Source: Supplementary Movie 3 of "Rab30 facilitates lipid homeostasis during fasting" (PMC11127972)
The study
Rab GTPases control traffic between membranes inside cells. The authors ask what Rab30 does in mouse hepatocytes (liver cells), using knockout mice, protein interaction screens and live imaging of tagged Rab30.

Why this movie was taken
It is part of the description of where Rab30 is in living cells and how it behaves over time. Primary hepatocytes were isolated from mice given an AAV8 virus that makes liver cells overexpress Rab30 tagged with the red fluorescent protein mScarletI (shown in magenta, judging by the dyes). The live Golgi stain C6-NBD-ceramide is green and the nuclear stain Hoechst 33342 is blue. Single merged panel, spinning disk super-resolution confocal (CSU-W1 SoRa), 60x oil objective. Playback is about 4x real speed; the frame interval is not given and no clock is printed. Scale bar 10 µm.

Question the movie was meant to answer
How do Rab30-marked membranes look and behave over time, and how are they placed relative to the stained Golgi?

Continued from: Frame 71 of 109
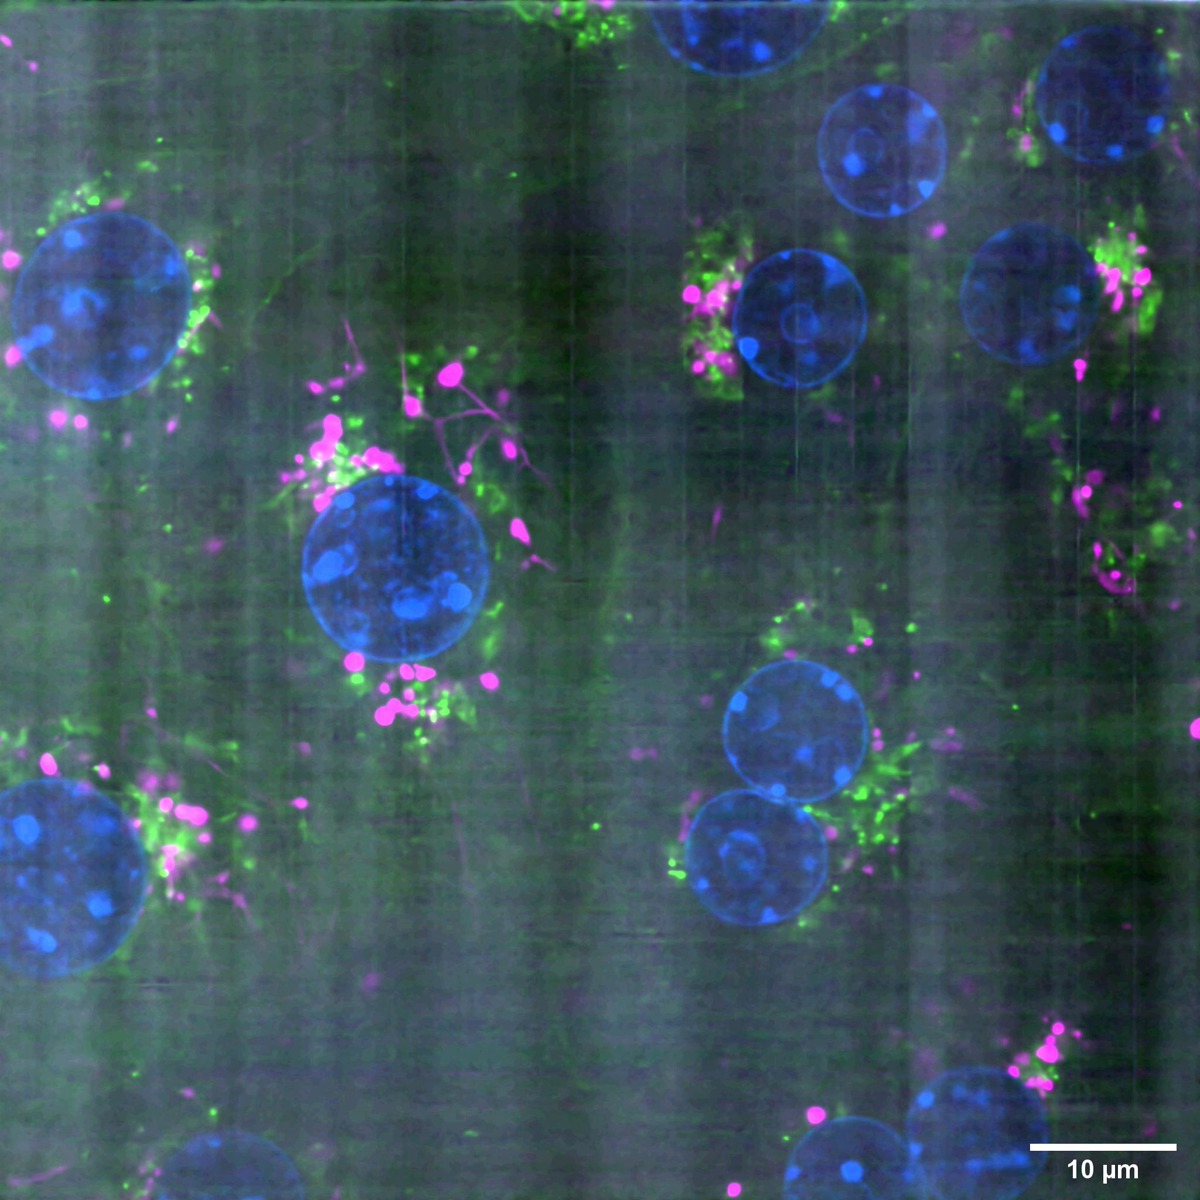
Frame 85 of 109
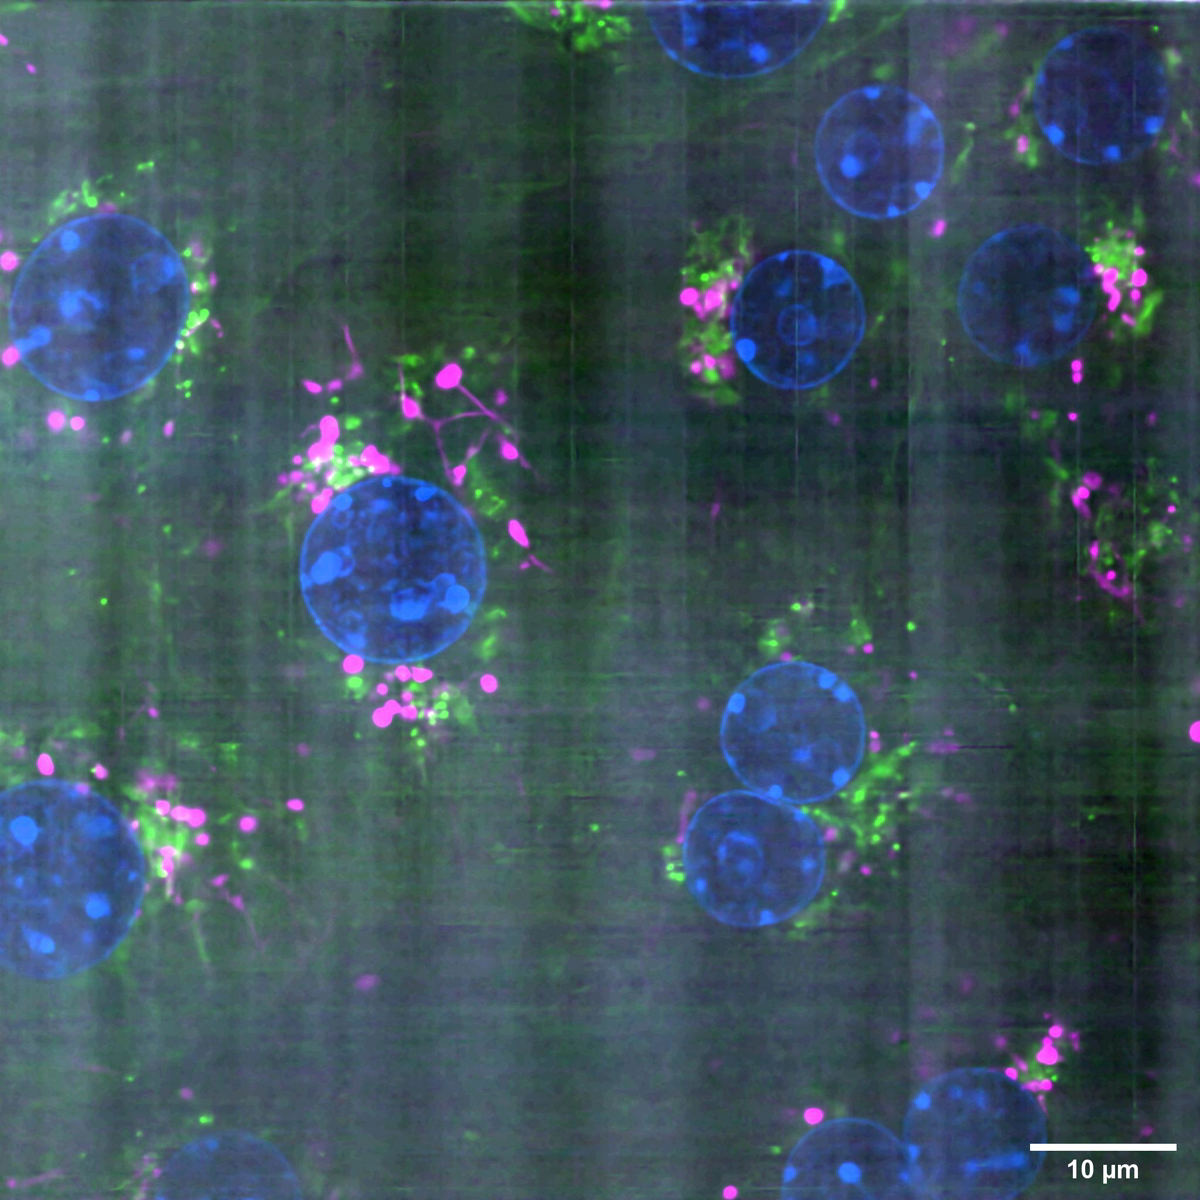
The Rab30 loop above the large central nucleus is standing, while nearby free ends change. All its arms persist and stay at least as bright, with the globules at its corners in place. Beyond the outlying globule, by contrast, the forked tubule first hooks, then fades to a short remnant; retraction or loss of focus would both do this. The outward process on the neighbouring globule dims slightly.

In the right-hand cell, the curved Rab30 element carries a straight tail about 2 µm long, clear near frame 80 and bent or fainter by frame 85. The small Rab30 spot about 3 µm from the two-lobed body was a dim blur in nearly the same place at frame 71, so it has mainly come into focus and need not be a released carrier.

In the lower-left cell, a ceramide-labelled process 3–4 µm long now stands out from the Golgi, with Rab30 near its base. A faint version lay there earlier, so it too has sharpened, but it shows that elongated Golgi membrane and Rab30 tubules can meet end to end. The isolated carrier stays within about 1 µm and dims. Bulky globules remain against ceramide-labelled Golgi.

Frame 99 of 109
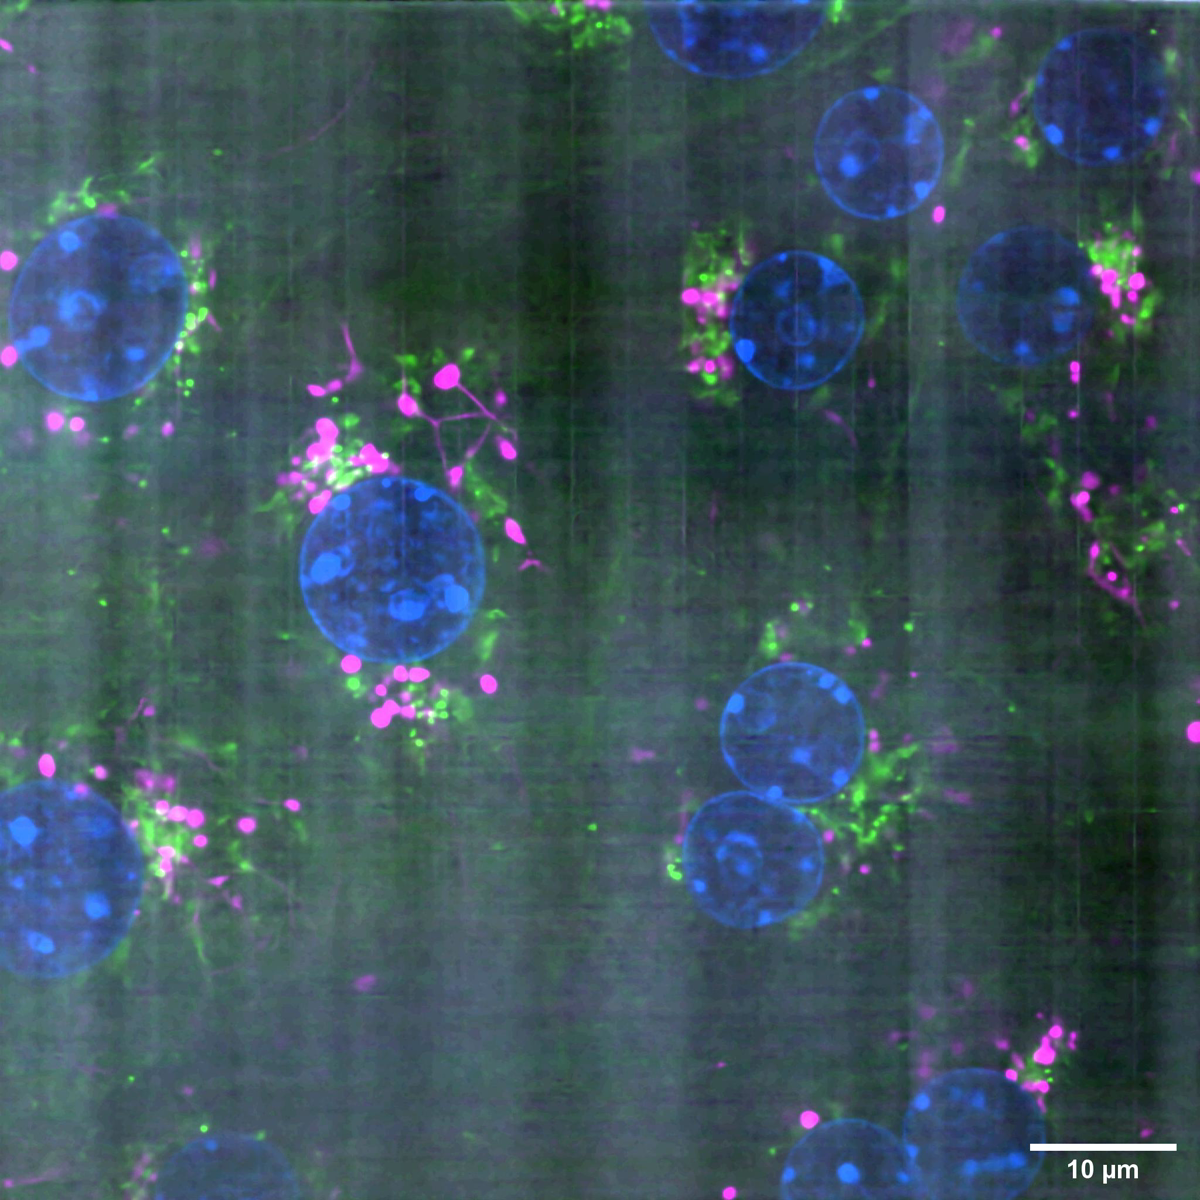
Rab30 strands joined to globules at both ends outlast the free ones. Above the large central nucleus, the loop keeps its arms, its angular junctions and its globules. A standing set of tubules held at several points would look like this, and straight arms could mean tension, though nothing here measures force. Beyond the outlying globule, the last of the free tubule fades almost to nothing. On the nucleus's outer side, the fork contracts to a small bent tip separated from its globule by a very dim neck; it stays close by, so if it has been cut off it has not been carried away.

In the lower-left cell, the thin Rab30 bridge between the Golgi cluster and two outlying bodies has become faint. The right-hand cell's tail shortens, then reaches out again within the interval, so it is a labile end on a steady base. The small spot near the two-lobed body has stayed where it was, which gives no support to its being a travelling carrier. The isolated carrier drops to roughly half its brightness while shifting back and forth by about 1 µm, so it is probably leaving the focal plane.

Bulky globules remain against ceramide-labelled Golgi.

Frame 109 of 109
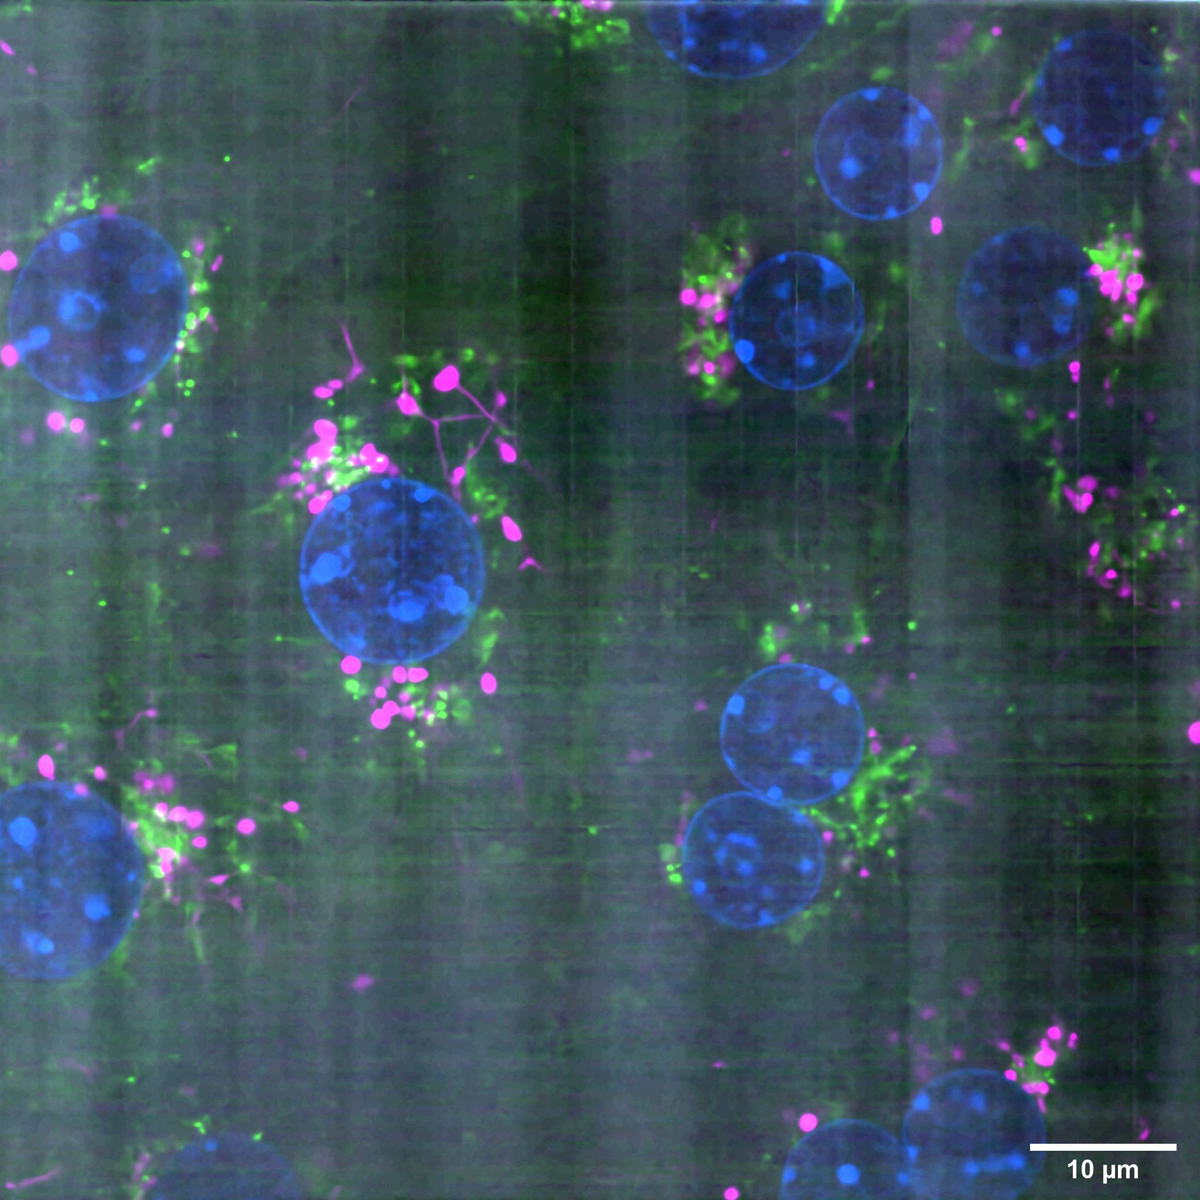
Rab30 tubules remain the changeable part of the compartment to the end. In the right-hand cell, the outward tail swings sideways between frames 104 and 106 and is still faintly visible at the end, while the curved element at its base breaks up in the last two or three frames into separate rounded bodies. Beading or scission of a stretched tubule could do this, as could a tilt out of focus; no piece moves away.

In the lower-left cell, a tapered Rab30 body draws its point out toward a ceramide-bright bead and nearly reaches it, another sign that Rab30 membranes make contact with ceramide-rich ones. In the binucleate cell, the ceramide-labelled Golgi keeps the short processes it already had, with little Rab30. Above the large central nucleus, the loop is unchanged, and a faint process shows again beyond the outlying globule.

Bulky globules still sit against ceramide-labelled Golgi. Across the movie, Rab30 marks a Golgi-associated, partly overlapping compartment of steady globules, long-lasting strands and labile free ends. Much of the network's apparent growth goes with a slow focal drift. What these membranes carry, and how far overexpression shapes them, cannot be judged here.

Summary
Rab30, a GTPase that in its active form recruits effectors to membranes, occupies a Golgi-associated compartment in these hepatocytes. Its steady part is a set of globules about 1–2 µm across; those around the large central nucleus mostly stay within about 0.4 µm of their starting places, and one shifts about 0.8 µm. Its labile part is thin tubules and small bodies. In the upper-left cell, a 3 µm tubule lets go of one Rab30 body and is drawn back into another by about frame 24 with a ceramide bead at its tip. An isolated carrier creeps along a line, then springs back about 1.5 µm (frames 40–41). In the right-hand cell, small bodies gather into a two-lobed body (frames 15–65), and a curved element breaks into spots at the very end. Above the central nucleus, strands link globules in a loop that is clear from about frame 61. Blurred traces of it exist from the start, and nuclei across the field slowly change section together, so it probably came largely into focus rather than being built. Motors on microtubules, with recoil when they let go, would explain the movements, but neither is labelled. No carrier was clearly released. Real times are unknown because the frame interval is not given.

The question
Rab30 marks stable rounded globules, a long-lasting network of strands, and free tubules that extend, swing, retract and sometimes part from a globule and close up again (frames 53–65). Most Rab30 bodies (about 70%) lie within 0.5 µm of bright ceramide, but only about a fifth to a quarter of the Rab30 area overlaps it. Most outlying tubules carry little visible ceramide; exceptions are the bead-tipped tubule (frames 9–24) and a mixed tubule on the other side of the same nucleus (frame 29). The movie answers shape and short-term behaviour fairly well. It answers placement only partly: one merged plane with saturated globules cannot identify the Golgi face or prove continuity, and focal drift limits any claim that a structure is new. Overexpression may alter size and distribution. Fusion, scission and cargo delivery are not resolved.

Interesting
1. A Rab30 tubule pulls a ceramide-bright bead back about 2.5 µm to its parent body (frames 9–24). Rab30 membrane could be retrieving or tethering a Golgi element, or the bead could be the tubule's own ceramide-rich tip. The movement is fairly certain, the meaning a guess. A protein Golgi marker in the bead, repeated in cells with Rab30 locked inactive, would help separate these.

2. The isolated carrier advances slowly over many frames and returns in one. This fits membrane stretched by a motor and recoiling on release. The jump is certain, the tension a guess. Depolymerising microtubules should abolish the advance, and cutting the tail with a laser should trigger the recoil. In a companion movie of the study, a globule likewise shows a process of about 3–4 µm that is gone later, so such extensions are not peculiar to this field.

3. Rab30 globules adjoin ceramide-rich membrane yet remain mostly separate. They could be a distinct Golgi domain, endosomes docked there, or swellings caused by overexpression. In HeLa cells tagged Rab30 colocalizes with the cis-Golgi protein GM130 (PMC4714835), whereas NBD-ceramide is best known as a trans-Golgi marker (PMC11326893), so part of the separation could be different Golgi faces. Tagging Rab30 at its own gene, with cis-Golgi, trans-Golgi and endosome markers and electron microscopy, would test this; volume imaging would show whether the strand loop is really permanent.

